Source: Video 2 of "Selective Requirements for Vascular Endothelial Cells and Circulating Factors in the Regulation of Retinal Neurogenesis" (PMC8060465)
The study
The authors use zebrafish embryos to ask what blood vessel cells and circulating factors each contribute to development of the retina. In one system, cdh5:gal4 drives UAS:nfsB-mCherry (nitroreductase fused to mCherry) in vascular endothelial cells; the drug metronidazole (Met), given from 12 h post-fertilization (hpf), is converted into a toxin in cells that carry nitroreductase.

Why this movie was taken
It is one of a set checking the eye vessels under different treatments. This embryo carries cdh5:gal4 only and received Met, so it has the drug but no nitroreductase. It was alive, immobilised with tricaine in agarose, one eye facing the objective. Single panel, one focal plane, transmitted light (DIC), no fluorescent marker shown; 40x lens. The methods give 48 hpf, 40 ms exposures and continuous imaging for 1 min; the file's exact time span is not stated. The yellow scale bar appears to read 10 µm, but is barely legible.

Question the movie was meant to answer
Is any material moving through the vessels of the eye, and if so, where and in which direction?

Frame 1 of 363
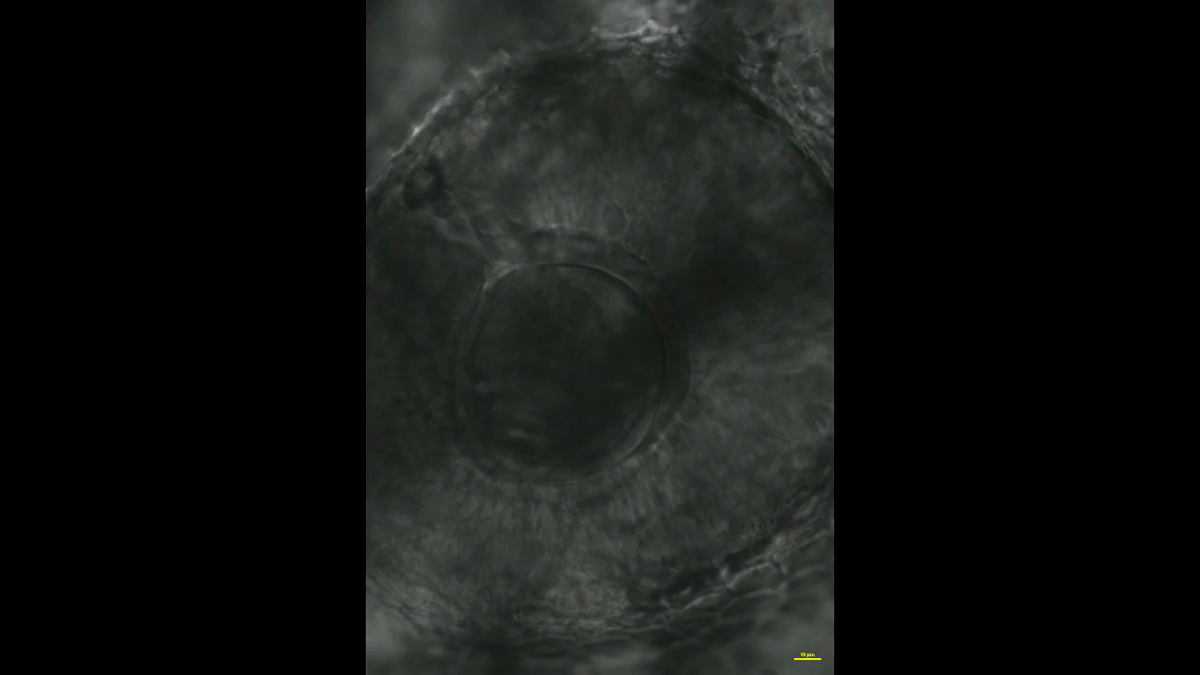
This is the eye of a living zebrafish embryo at about 48 hpf, when the retina is still maturing and its first blood supply has only recently formed. The lens sits at the centre, bounded by a smooth refractile edge, and the neural retina wraps around it; the fine radial streaks are elongated retinal cells spanning from the lens side toward the outer rim. At this age, hyaloid vessels normally enter through the choroid fissure and spread over the back of the lens, while superficial vessels encircle the eye. The heart drives red cells through these narrow endothelial tubes, delivering oxygen and circulating factors to the retina.

A cell-lined gap interrupts the retina between the lens and the eye margin, with rounded profiles at its outer end. It is probably the choroid fissure with its vessel, and the space between lens and retina beside it could carry a hyaloid branch. Without an endothelial marker, I hold both loosely.

This embryo makes Gal4 in its endothelium but no nitroreductase, so metronidazole should leave its vessels alive; the movie tests whether they carry flow. The lens and layered retina look intact, with no obvious gross degeneration, but a single frame cannot show whether blood is moving, or which way.

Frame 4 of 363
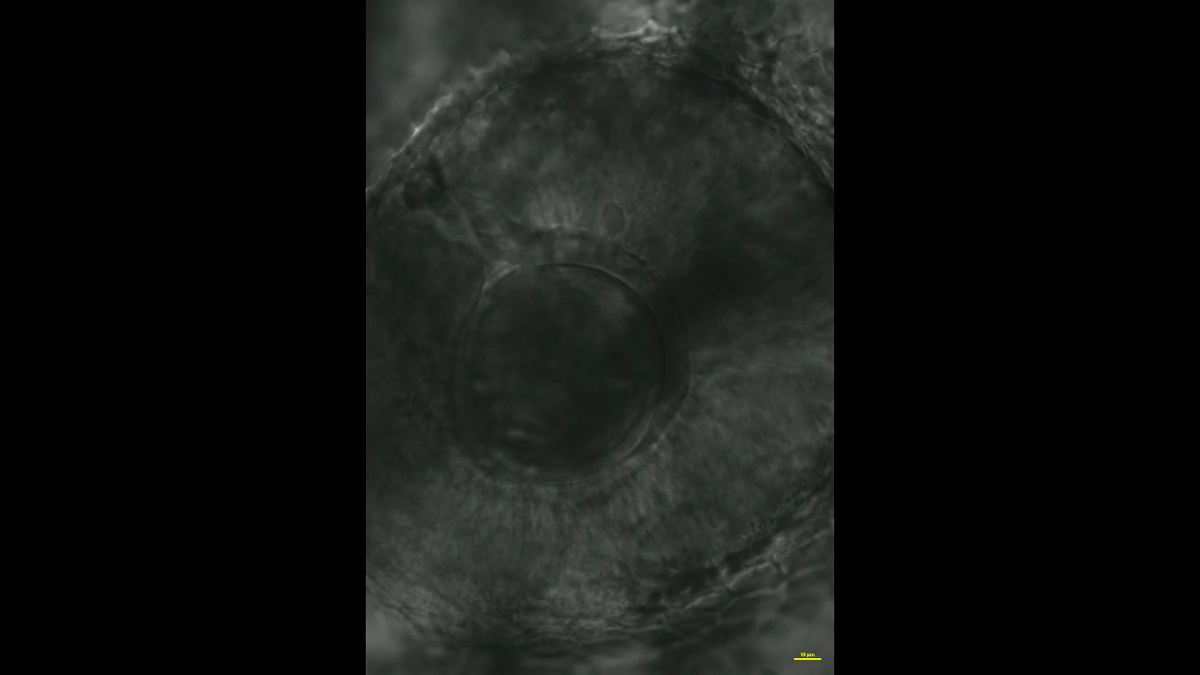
Blood is probably already passing through the vessel at the outer end of the presumed choroid fissure. In the first frame its rounded profile had a pale centre and a dark rim; the centre then darkens and breaks into mottled patches, while the retinal cells and lens edge beside it keep their outlines. A change confined to the lumen fits red cells entering and leaving the focal plane better than remodelling of the vessel wall, which should be much slower. Pulsing of the wall could add to it.

The space between lens and retina near the fissure also changes its pattern of light and dark patches, as it would if cells were moving through a hyaloid branch. The strongest change of all lies away from the fissure, along a narrow strip that runs in from the eye margin, about a third of the way round the eye, to the lens rim. Its position suits a superficial radial vessel crossing the retina. Neighbouring retina changes far less, so this is not the whole eye moving. No single cell can be followed over so few images, so direction stays open here, but perfusion despite metronidazole already looks likely.

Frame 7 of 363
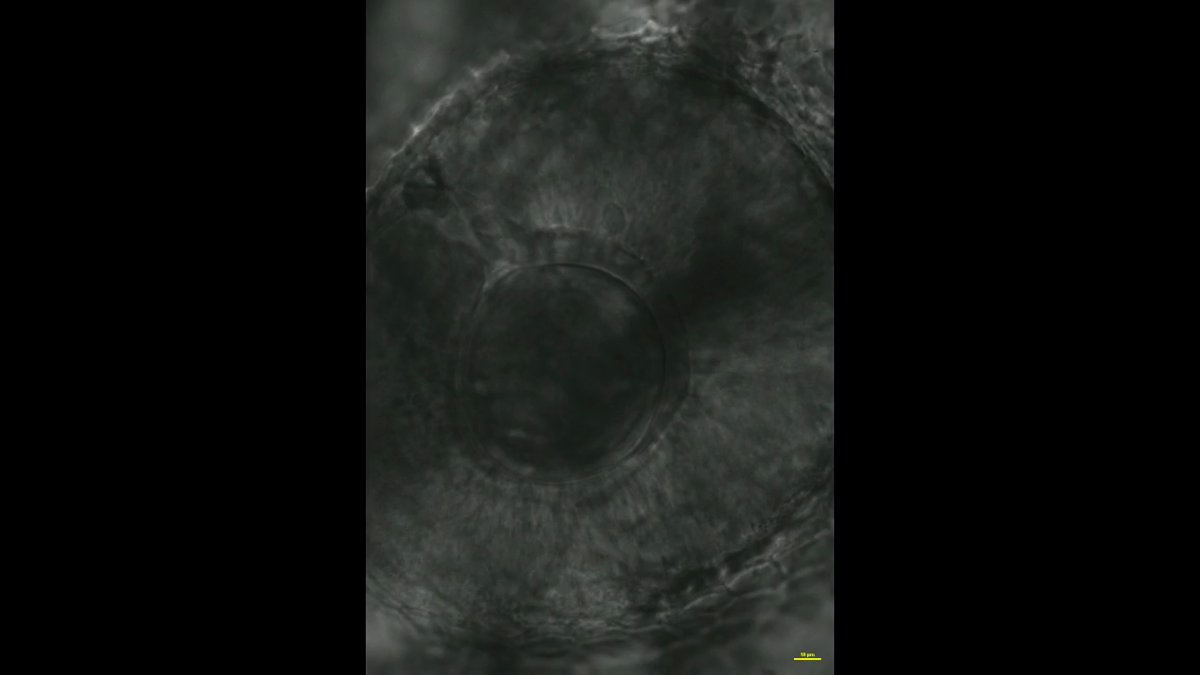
Blood cells keep replacing one another in the presumed vessel at the fissure's outer end: its mottled round profile becomes a broader dark patch with a pale edge, while the retina around it holds still. The eye does not shift measurably, so a heartbeat nudging the head or a drift of focus is not needed to explain the change. Slow tissue remodelling could not do it at this speed, and wall pulsing alone would not exchange a mottled filling for a dark one.

The light and dark bands between lens and retina rearrange as well, and so do patches along the strip from the eye margin to the lens rim. Change is therefore following narrow, vessel-shaped paths, which is what red cells in a connected set of tubes would produce. It is still too early to follow a cell from one position to the next, so the heading remains unknown.

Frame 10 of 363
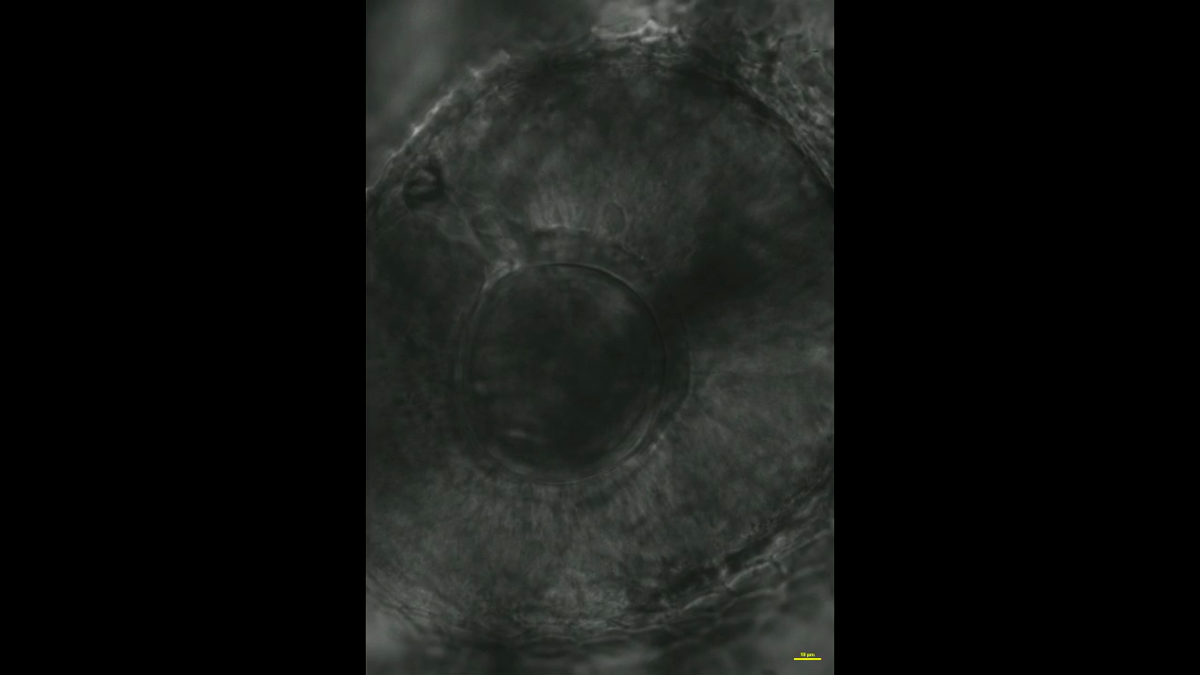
The presumed vessel at the outer end of the fissure changes its contents again while the surrounding tissue stays steady, which strengthens the case for perfusion. Its broad dark patch persists briefly, then is replaced by a compact, dark-rimmed profile with a pale band inside, somewhat like the first frame. The radial retinal cells barely change. Red cells passing through the focal plane probably cause the switch, though pulsing of the vessel wall could contribute.

At the far end of the space between lens and retina, a rounded profile has moved a few micrometres toward the fissure, a first hint that this hyaloid branch drains that way. The file holds a new image only about every third frame. If it spans a minute, that is about two images a second, close to the heart rate of roughly 130 beats per minute measured in anaesthetised embryos slightly older than this (PMC13498993). The beat itself therefore cannot be resolved, and fast cells can jump more than a cell length between images.

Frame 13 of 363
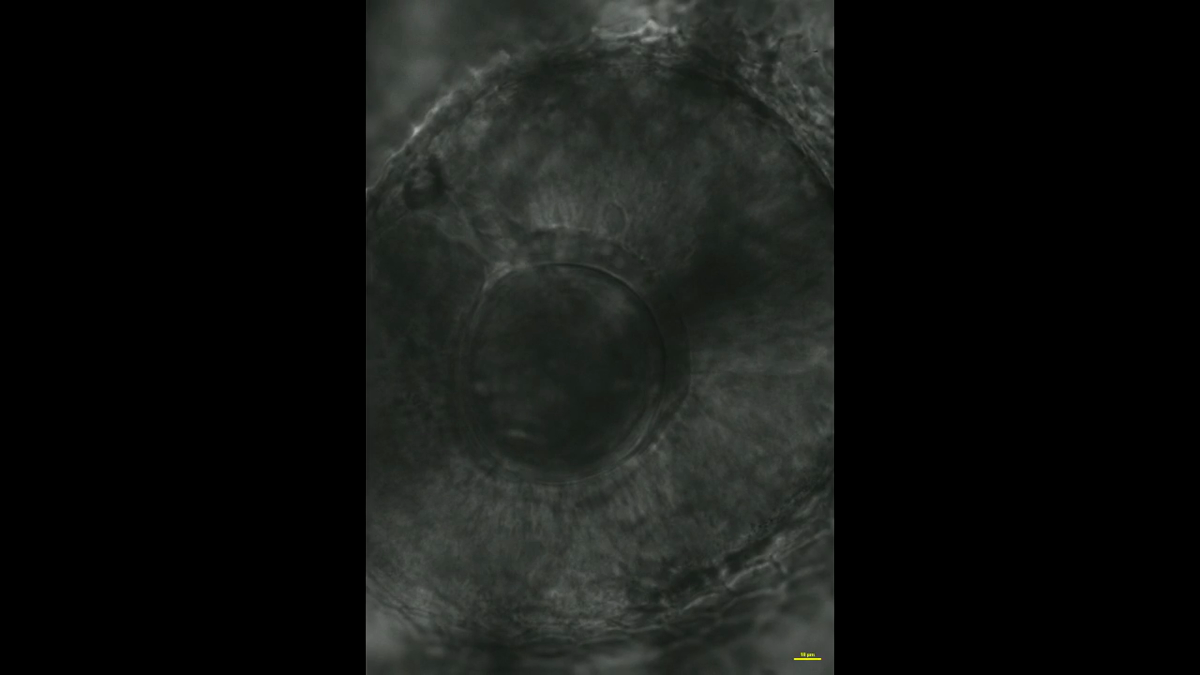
Blood cells continue to replace one another in the presumed fissure vessel: the compact profile with its pale band breaks into a mottled cluster and stays dark-rimmed and patchy. The eye holds its position while this happens, and the retina beside the vessels changes no more than usual, so the exchange belongs to the lumen.

In the hyaloid space, two rounded profiles now lie side by side on the stretch away from the fissure, closer to it than the profile seen just before. They are probably red cells advancing along the lens surface toward the fissure, at roughly 5 µm per new image if the scale bar is 10 µm. The fissure itself is known to carry both the incoming hyaloid artery and the outgoing hyaloid vein, with peripheral hyaloid vessels draining to the vein (PMC4406013). Movement toward the fissure therefore fits venous drainage, rather than arterial blood spreading from the fissure into this branch. Only a few images support the path so far.

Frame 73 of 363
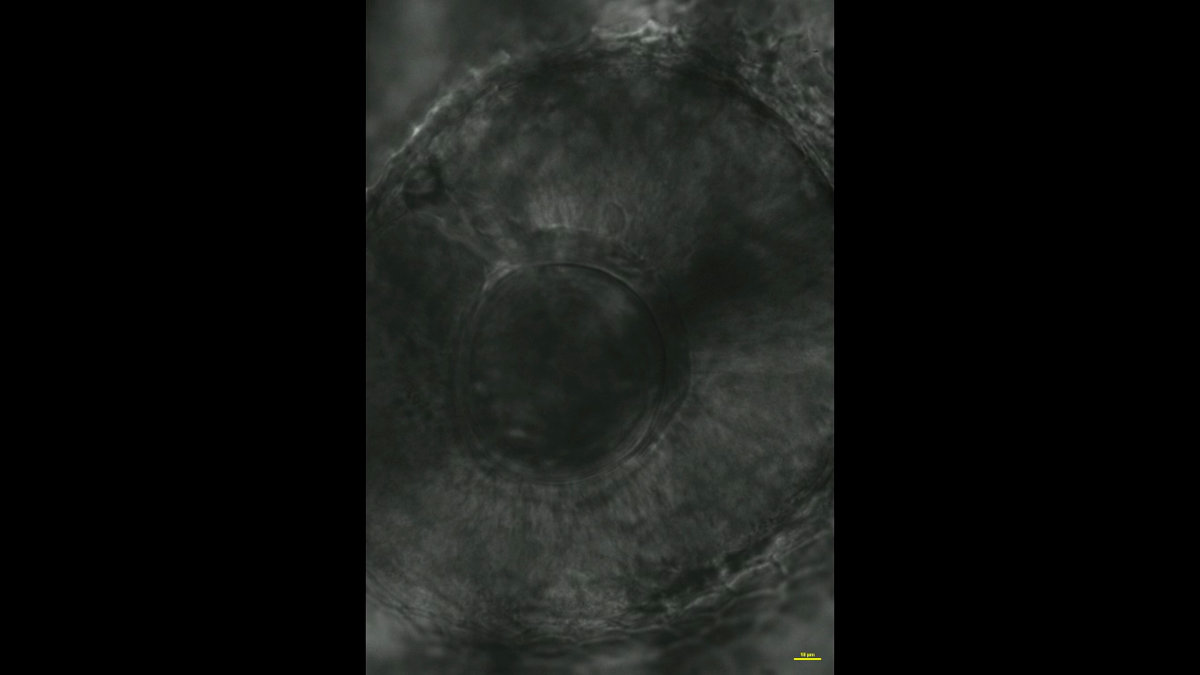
Blood cells are draining through the hyaloid branch beside the lens toward the fissure, as expected if the endothelium survives metronidazole. Since the last note a group of bright and dark-edged profiles has entered at the end of the branch away from the fissure, stepped along the lens surface by about 5 µm per new image, and passed into the fissure. After a short empty stretch, the darker streaks now at the far end are the next arrivals, two elongated cells travelling side by side. The presumed fissure vessel keeps its place and size, with a rounder, paler-centred filling.

The second hyaloid path runs along the lens rim from opposite the fissure. Cells creep along it more slowly, about 2 µm per image, also toward the fissure's side. In the superficial path, dark profiles run in from the eye margin to the lens rim at about 11 µm per image, until traffic near the margin stops just before this frame. Retina and lens keep their positions throughout. Peripheral hyaloid vessels normally drain to the hyaloid vein (PMC4406013), so the two slower paths are probably venous.

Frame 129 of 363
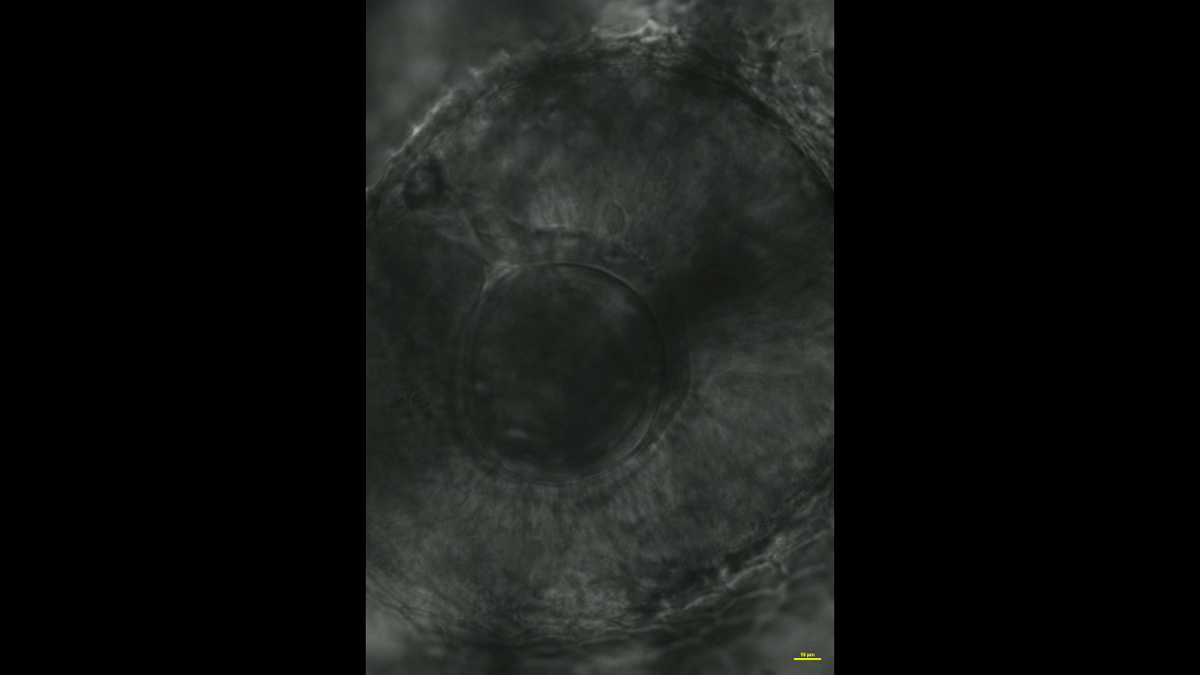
Red cells keep draining through the hyaloid branch toward the fissure, and single cells can now be followed. The two elongated cells that had just arrived travel side by side along the lens surface and reach the fissure, a longer file of cells follows, and another elongated cell is part-way along the branch at this frame. The slower train on the lens rim also keeps advancing toward the fissure's side. The presumed fissure vessel keeps its place and calibre while its filling turns from pale-centred to dark and mottled, which fits cells being delivered to it.

In the superficial path a stretch without cells moves downstream. The pause first seen near the eye margin reaches the lens rim, then the vessel running outward across from the fissure, and finally the outer margin there, before cells refill it in the same order. A gap travelling this way joins these segments into one route with one direction, and it is probably plasma between groups of cells. The retina and lens edge hold still, with no sign of collapse or degeneration, so metronidazole alone has not closed these vessels.

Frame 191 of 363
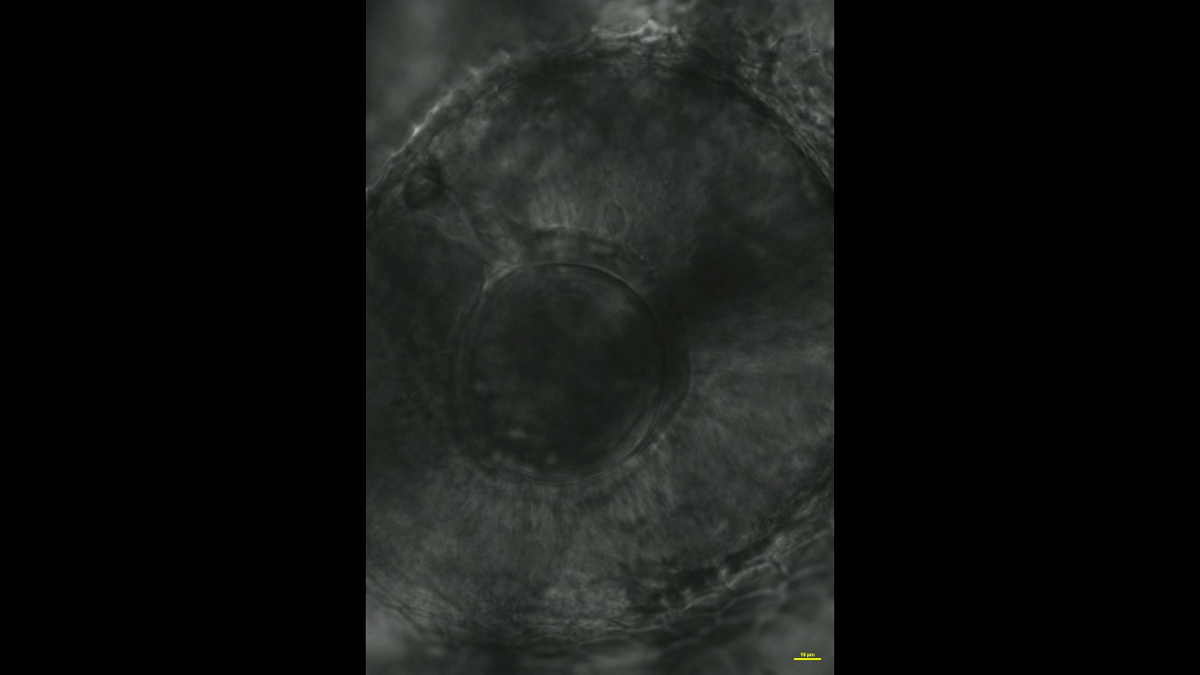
A dense train of blood cells is moving along the lens rim, in a hyaloid vessel my earlier notes only touched on. The bright spots near the lens margin opposite the fissure do not simply appear and vanish: each one steps about 2 µm per new image along the rim toward the fissure's side, with others behind it, while the brighter streak beside them stays put. Nearer the fissure they leave the lens outline and continue in the gap between lens and retina, so distortion by the lens is unlikely to have created or reversed the movement.

The hyaloid branch on the fissure's other side thins to isolated cells and then receives new ones, again heading to the fissure. Both branches therefore converge there, as peripheral hyaloid vessels do when they drain to the hyaloid vein (PMC4406013). The fissure vessel keeps its calibre as its contents vary.

At the outer margin across from the fissure, a pale body has settled in the vessel and hardly moves, while other cells still slip past. It is probably a blood cell held against the wall. Lens and retina remain intact.

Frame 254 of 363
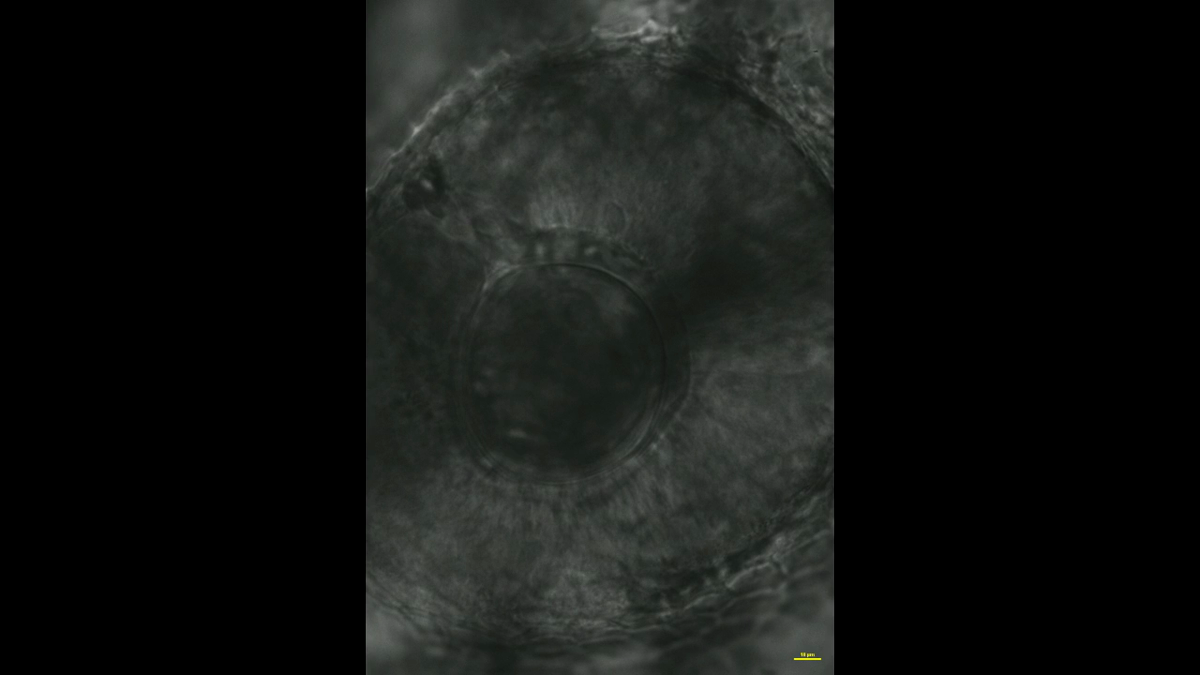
A closely spaced group of blood cells now fills the hyaloid branch: compact bright profiles separated by dark bands line the space between lens and retina beside a steady retina. They did not arrive all at once. Cells entered at the end away from the fissure well before this frame and advanced toward it, bunching as they went. The presumed fissure vessel shows a bright centre in the same image, possibly a cell leaving the eye. Along the lens rim the dense train has moved on toward the fissure's side, leaving only a few cells beside the fixed streak.

A second route is now clear across from the fissure. Cells run in from the eye margin, follow the lens rim, turn outward and continue along the outer margin. Known superficial flow enters by the nasal radial vessel and leaves by dorsal and ventral ones (PMC4406013); with the fissure ventral, this route fits nasal inflow and dorsal outflow. The body held at the outer margin lets go and creeps away downstream. A cell-free stretch seen earlier at the inflow end then reaches the margin, before cells return. Retinal movement cannot explain such an ordered sequence.

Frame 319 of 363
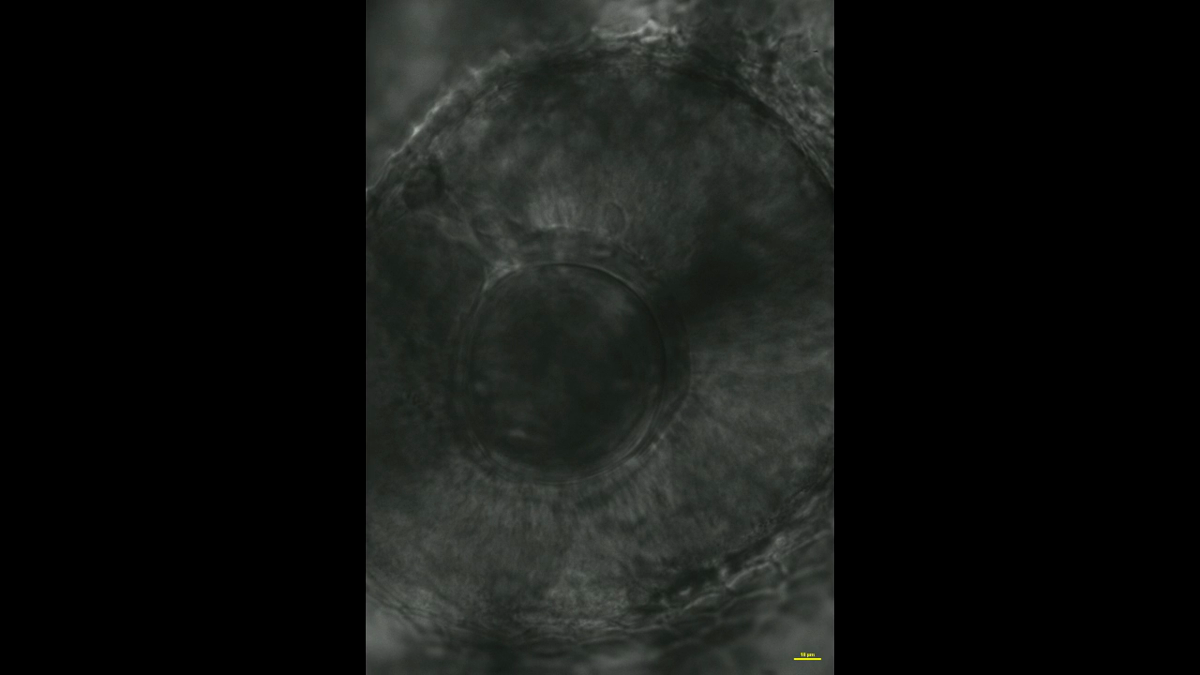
Blood cells continue to converge on the fissure through both hyaloid paths. The bunched row in the space between lens and retina first advances slowly, at about half its earlier pace, then passes into the fissure and clears. A single cell then crosses the whole branch in the same direction, with more behind it. Lodged cells would not do this, so the row was a queue in a flowing vessel.

Opposite the fissure, a new file of bright spots rounds the lens rim toward the fissure's side while the fixed streak stays still. The pair seen near the lens margin keeps its order and spacing as it advances and reaches the gap outside the lens, so these are the same cells moving rather than a chance sequence of different ones. They have just begun to slow.

In the superficial route, dark profiles still run in to the lens rim and out toward the margin across from the fissure. A rounded profile about 8 µm wide appears briefly in the outgoing vessel, a plausible size for a red cell. Retina and lens remain intact, so metronidazole alone still shows no visible harm.

